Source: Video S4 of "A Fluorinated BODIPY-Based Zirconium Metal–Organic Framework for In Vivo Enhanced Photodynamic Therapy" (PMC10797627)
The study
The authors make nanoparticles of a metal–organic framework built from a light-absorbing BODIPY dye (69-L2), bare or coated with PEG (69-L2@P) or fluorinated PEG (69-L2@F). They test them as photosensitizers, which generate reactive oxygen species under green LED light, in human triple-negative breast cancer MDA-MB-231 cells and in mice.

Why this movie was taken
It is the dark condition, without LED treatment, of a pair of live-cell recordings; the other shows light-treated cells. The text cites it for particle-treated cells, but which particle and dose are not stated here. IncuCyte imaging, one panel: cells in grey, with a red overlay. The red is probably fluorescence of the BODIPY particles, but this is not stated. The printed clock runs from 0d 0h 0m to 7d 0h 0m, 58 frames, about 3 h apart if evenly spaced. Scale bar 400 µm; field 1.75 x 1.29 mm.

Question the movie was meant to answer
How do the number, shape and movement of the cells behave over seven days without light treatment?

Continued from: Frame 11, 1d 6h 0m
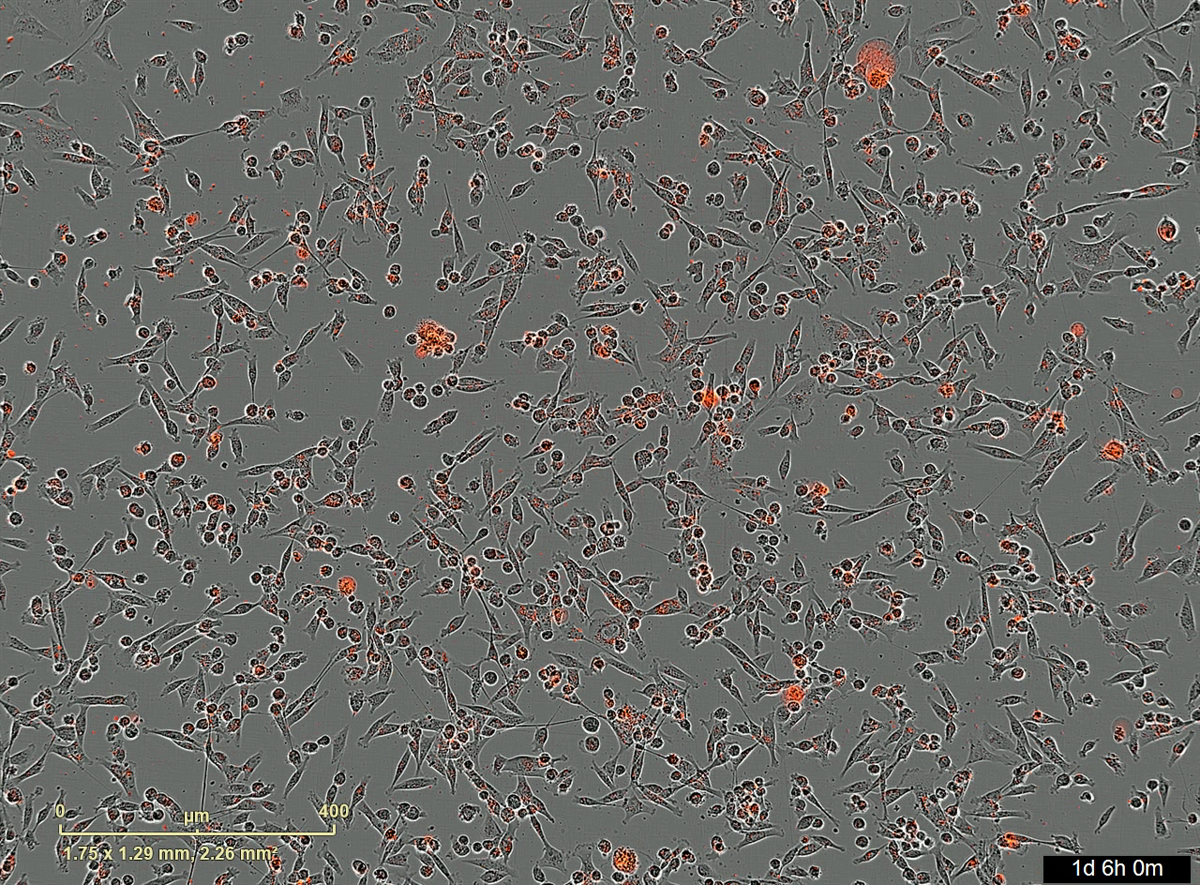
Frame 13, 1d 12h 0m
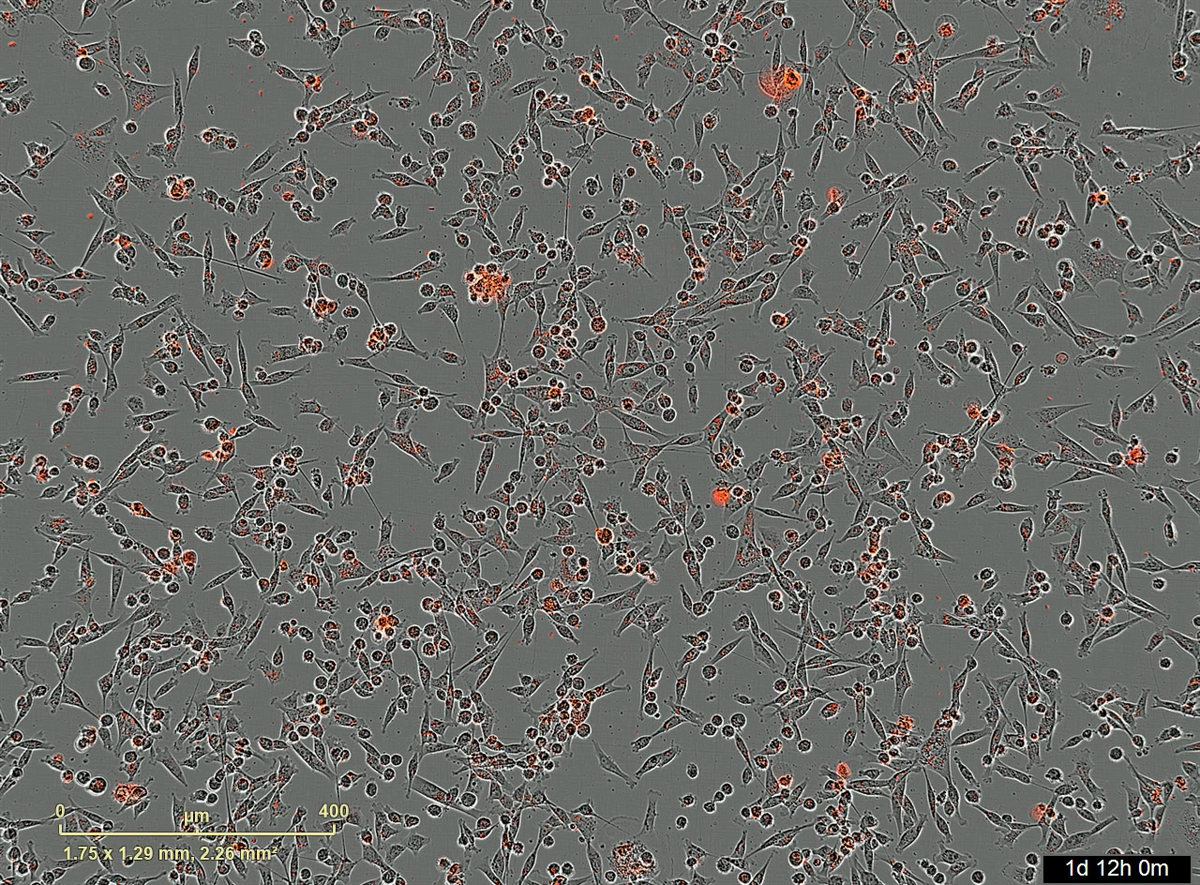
Without light, the cells keep crawling and regrouping, and 36 h of dark culture has not visibly stopped adhesion or polarity. In the paired light-treated recording, by contrast, most cells have ballooned into round bodies by 1d 3h and almost none move after 1d 6h, so the motile, spindle-shaped cells here are what escaping that injury looks like. More spread and spindle cells now fill the centre, some lined up end to end, while other areas stay open; cell bodies are barely more numerous than at 1d 6h, so regrouping accounts for most of this.

The round cells gathered around the central marked patch have mostly dispersed by 1d 9h, leaving a compact marked body of roughly cell size with only a few neighbours. Their contact was therefore brief, unlike stable adhesion. What is probably the same body then moves over 100 µm, perhaps carried by cells beneath it.

The large granule-filled body moves about 150 µm in the first 3 h, then nearly stops. The denser mass changes sides around it, so the pair may be rolling or pulled by attached cells. A pale balloon with a dense marked core is also the form of light-injured cells in the paired recording, so swelling after membrane failure is plausible here. The large clump travels mostly in the last 3 h and now forms a rosette of round cells joined to a long, process-bearing cell, a possible source of traction.

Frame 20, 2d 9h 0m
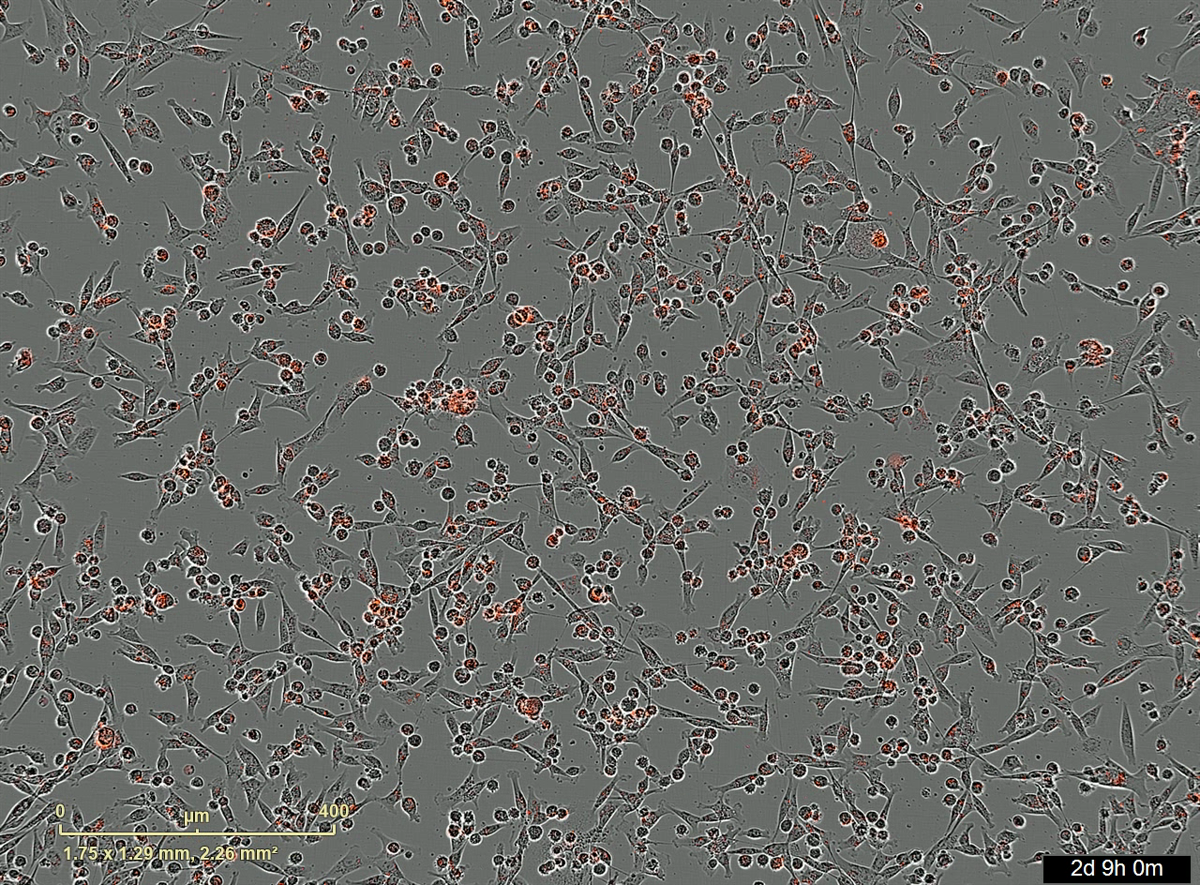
The cells go on crawling, spreading and rounding through 57 h without light, but expansion is weak. Cell bodies are about 1.4 times as numerous as at the start, and nearly all the gain was made by about 1d 18h; unchecked doubling every 30 to 42 h would have given 2.6 to almost 4 times. Division is therefore slow, or loss offsets it, and wide gaps remain. Round cells in pairs and chains become more common. Without untreated cells here, particle burden cannot be separated from poor plating or culture conditions.

The large clump barely moves until about 2d 0h, loosens into separate round cells, then apparently travels about 150 µm in the last 6 h and ends elongated beside spindle cells. Its loosening supports a multicell aggregate rather than one giant cell.

The large granule-filled body looks irregular at 1d 15h, partly covered by spindle cells, but at 1d 18h it is again a smooth, round body with its dense marked core, and by 1d 21h it is crossing the field edge. It had therefore not collapsed; neighbours may have deformed it and dragged it away.

Granules still overlie spread and round cells, but the labelled share of cell area has dropped by about a quarter since 1d 12h. Release by exocytosis, breakdown of the dye, dilution at division or loss of loaded cells could each contribute; in other work, proliferation and exocytosis are the main routes by which cells lose nanoparticles (PMC8827143).

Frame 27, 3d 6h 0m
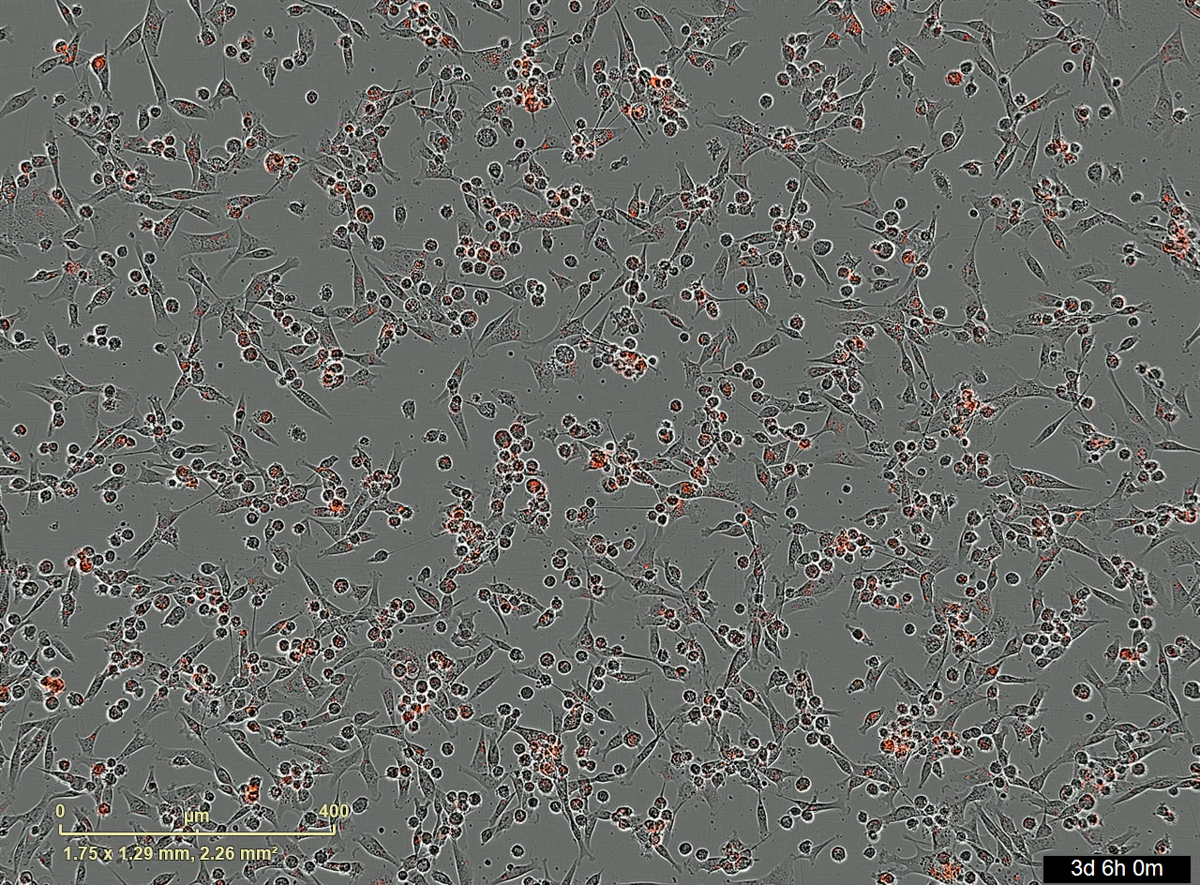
The population stays motile but has stopped expanding by 78 h in the dark. Cells keep exchanging neighbours every 3 h and remain spindle-shaped or branched, yet cell bodies are no more numerous than 21 h earlier, at least half of one expected doubling. From about 3d 0h wider bare areas open in the upper centre while round cells gather in chains and clusters, so cells are redistributing rather than filling space. Slow division, or division offset by loss, could explain this.

Round cells have increased by roughly half since 1d 12h and now make up perhaps a quarter to a third of the cells. That is too many for normal mitosis, which takes about a tenth of the cycle (PMC4049640), and this late they are unlikely to be awaiting first attachment. Weak adhesion, stress or mitotic arrest are possible; some are rough-edged, perhaps blebbing. They do not look like the ballooned, immobile bodies of the paired light-treated recording. In other work, dividing MDA-MB-231 cells also overlap vertically and swap places with neighbours (PMC4049640), which would add to the pairs seen here.

The large clump forms a rosette of marked round cells by 2d 15h, then cannot be followed confidently after about 2d 18h. Granules still overlie round and spread cells, but the labelled share of cell area is now about half its 1d 0h peak, without widespread death.

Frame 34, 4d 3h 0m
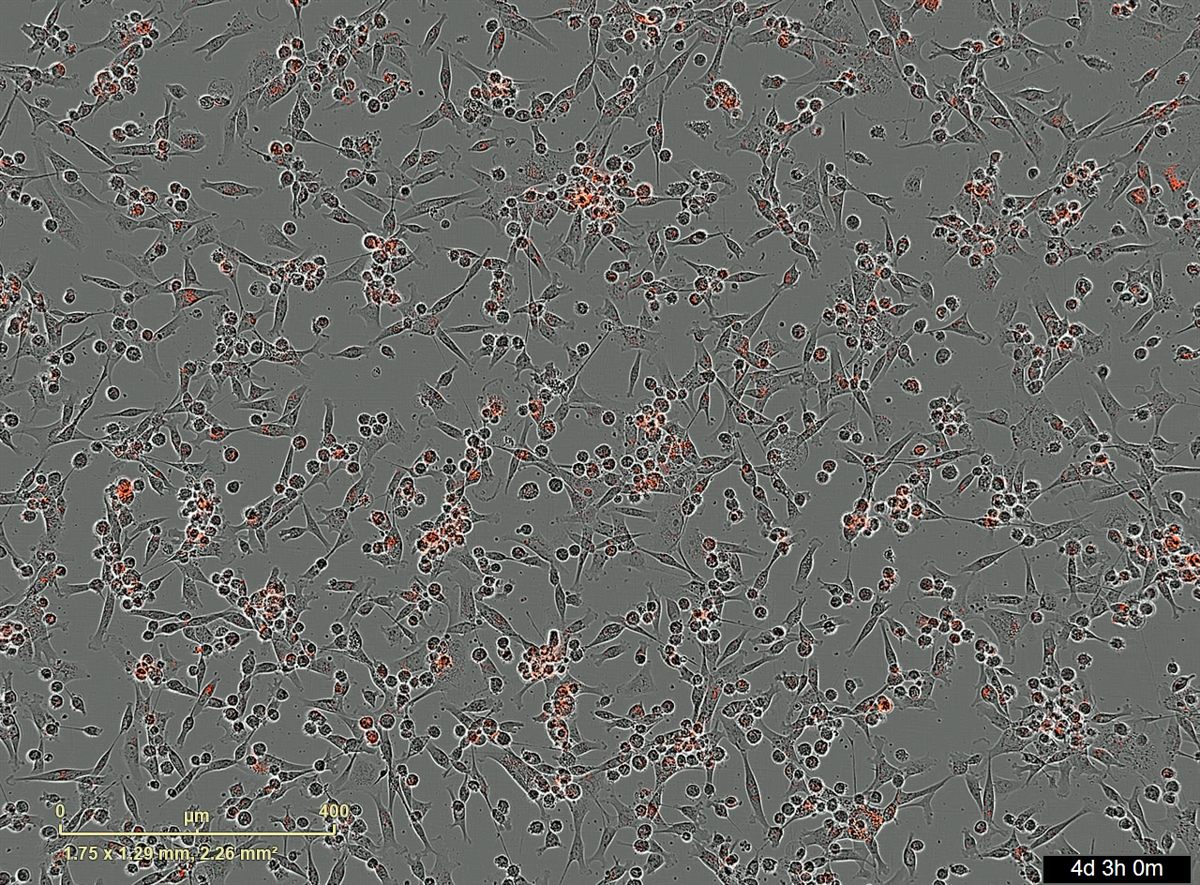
The cells are gathering into more distinct multicell clusters while remaining motile, and after 99 h in the dark the population still shows no expansion. The number of cell bodies matches that at 3d 6h and bare substrate persists, so slow division, or division offset by loss, remains likely.

Some clusters now last. A marked group in the upper centre stays in roughly the same place from at least 3d 18h, with round cells packed around a bright core, whereas a pale group that is compact at 4d 0h has loosened by 4d 3h. Weakly attached cells may be sticking to each other, to debris or to particle-coated neighbours. Signal is brightest in these clusters, but rounding and stacking concentrate the same particles into less area, so this need not mean more uptake; over all cells the labelled share has merely stopped falling, at about half its first-day peak.

A large, round, marked body about 50 µm wide at 3d 18h is replaced nearby by a flatter granular patch within 3 h, perhaps a giant cell spreading or one collapsing. Spindle-shaped cells remain common, so widespread death is not evident.

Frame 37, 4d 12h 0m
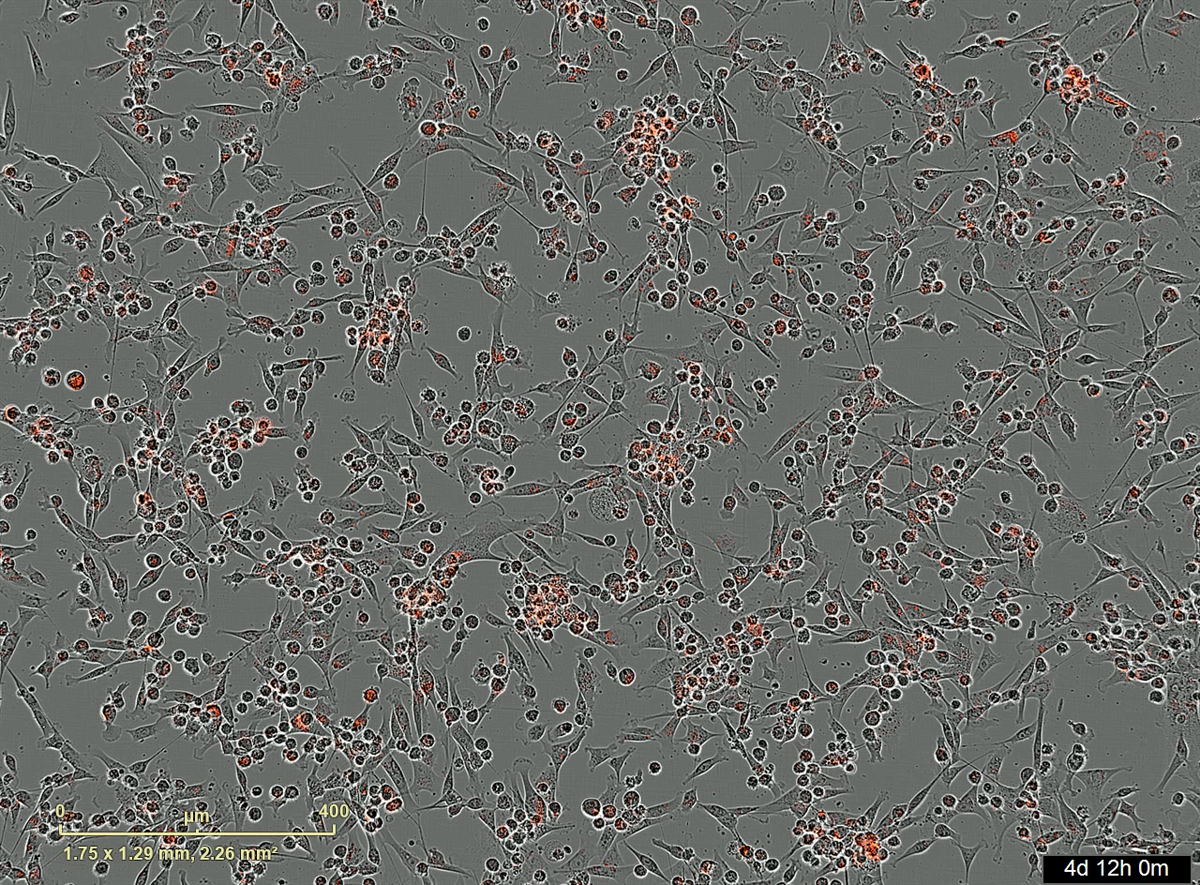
The cells are building and remodelling clusters while single cells keep crawling between them, so 108 h in the dark still leaves adhesion and motility working. The marked upper cluster persists throughout but travels roughly 70 µm relative to the substrate and trails a chain of round cells by 4d 12h. Spindle cells attached beneath or around it probably supply the traction. To its lower left, round marked cells form a rosette with radiating spindle cells by 4d 9h, and a tighter cluster lies nearby 3 h later, perhaps the same group contracting.

A pale, flat, granular cell about 60 µm wide is clear at 4d 9h and has shifted only slightly by 4d 12h. Its size suggests failed division or senescence-like enlargement, but it carries little visible signal, so a heavy particle load is not the obvious cause.

Round cells look denser in the lower half, yet gaps remain elsewhere, and overall number stays level; regrouping is the simplest explanation. Widespread death is still not evident.

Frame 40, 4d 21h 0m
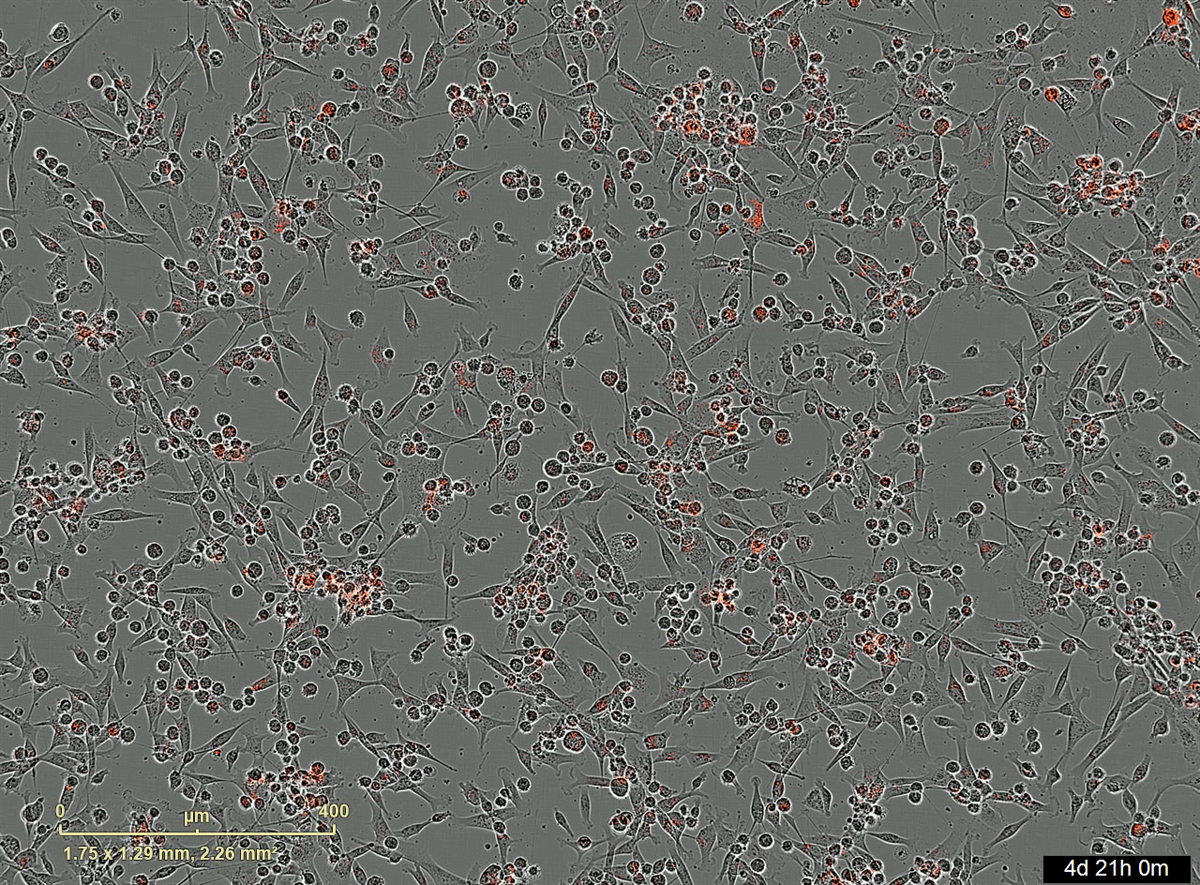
The clusters behave as loose, moving collections of cells rather than a growing solid mass, and adhesion and traction still work at 117 h in the dark. The upper marked cluster travels roughly 80 µm by 4d 18h, then nearly stops and ends broader and less compact. A lower one drifts steadily the opposite way and elongates, while the central one loses most of its bright core as its round cells spread apart. Because they move in different directions, a stage shift cannot explain this; the crawling cells attached to them probably pull them along.

A heavily marked patch, possibly one flat cell throughout, crosses over 300 µm in 9 h, slowing to roughly 50 µm between 4d 15h and 4d 18h. It looks compact among round cells at 4d 15h and flat at 4d 21h, so its identity is not certain; if it is the same cell, a high label load does not by itself stop migration in the dark.

The number of cell bodies is unchanged and round cells are at their most abundant, so net growth still looks weak. Spindle cells persist, and no wave of death is evident.

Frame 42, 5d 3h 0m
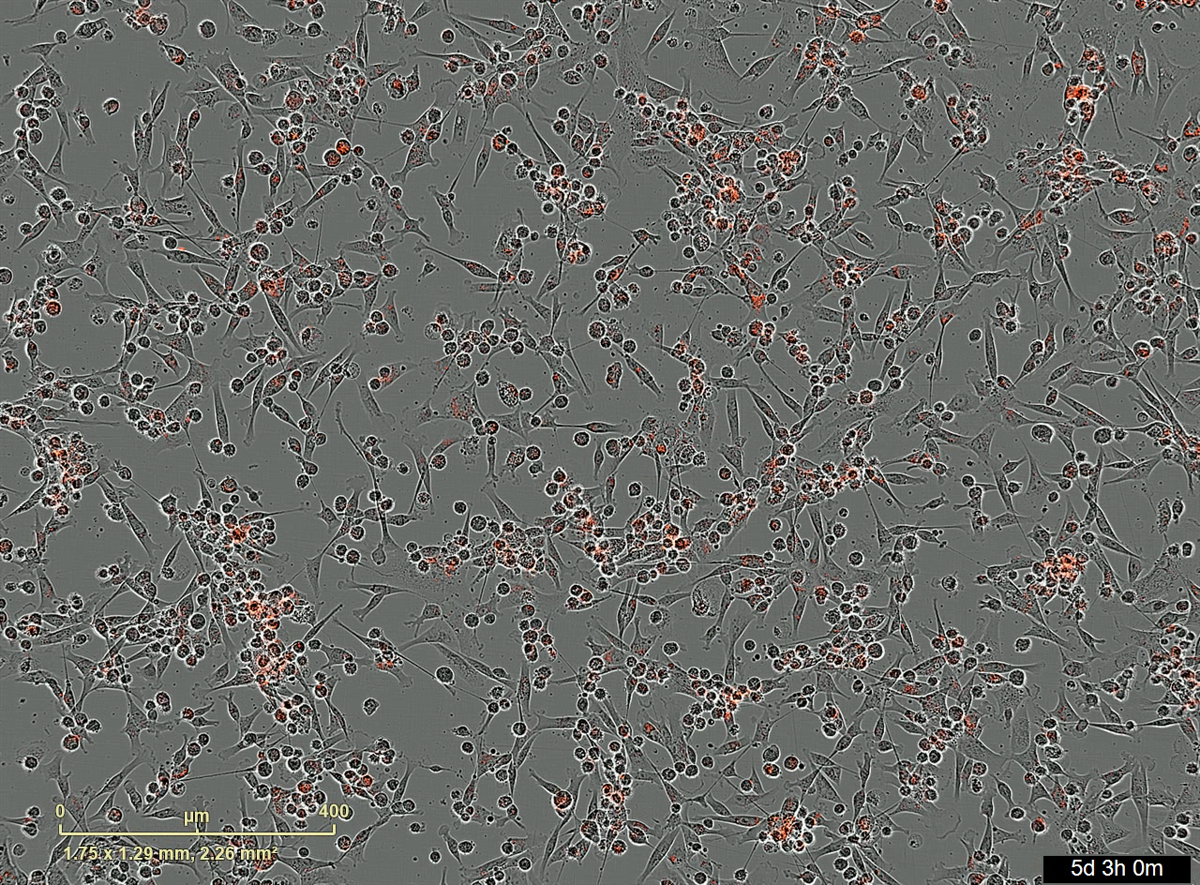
The clusters are being reshaped and joined rather than simply growing, so cells at 123 h in the dark still adhere and pull. The lower-left marked cluster turns its long axis by roughly 90° within 3 h, then shifts about 80 µm by 5d 3h, loosens into a column of round cells and comes to lie against another marked group. Spindle cells fan out from its edges and probably supply uneven traction. The central cluster tightens into a rosette at 5d 0h and opens again by 5d 3h, while the upper one draws out into a broken chain. Such quick reversals suggest weak, renewable contacts among round cells.

By 5d 3h several groups line up as a loose band across the centre and bare gaps lie beside it, so density is redistributed; number has not risen. Signal remains brightest where round cells stack, but granules also overlie spindle and large flat cells. Round cells stay abundant, so poor attachment or stress persists without a visible wave of death.

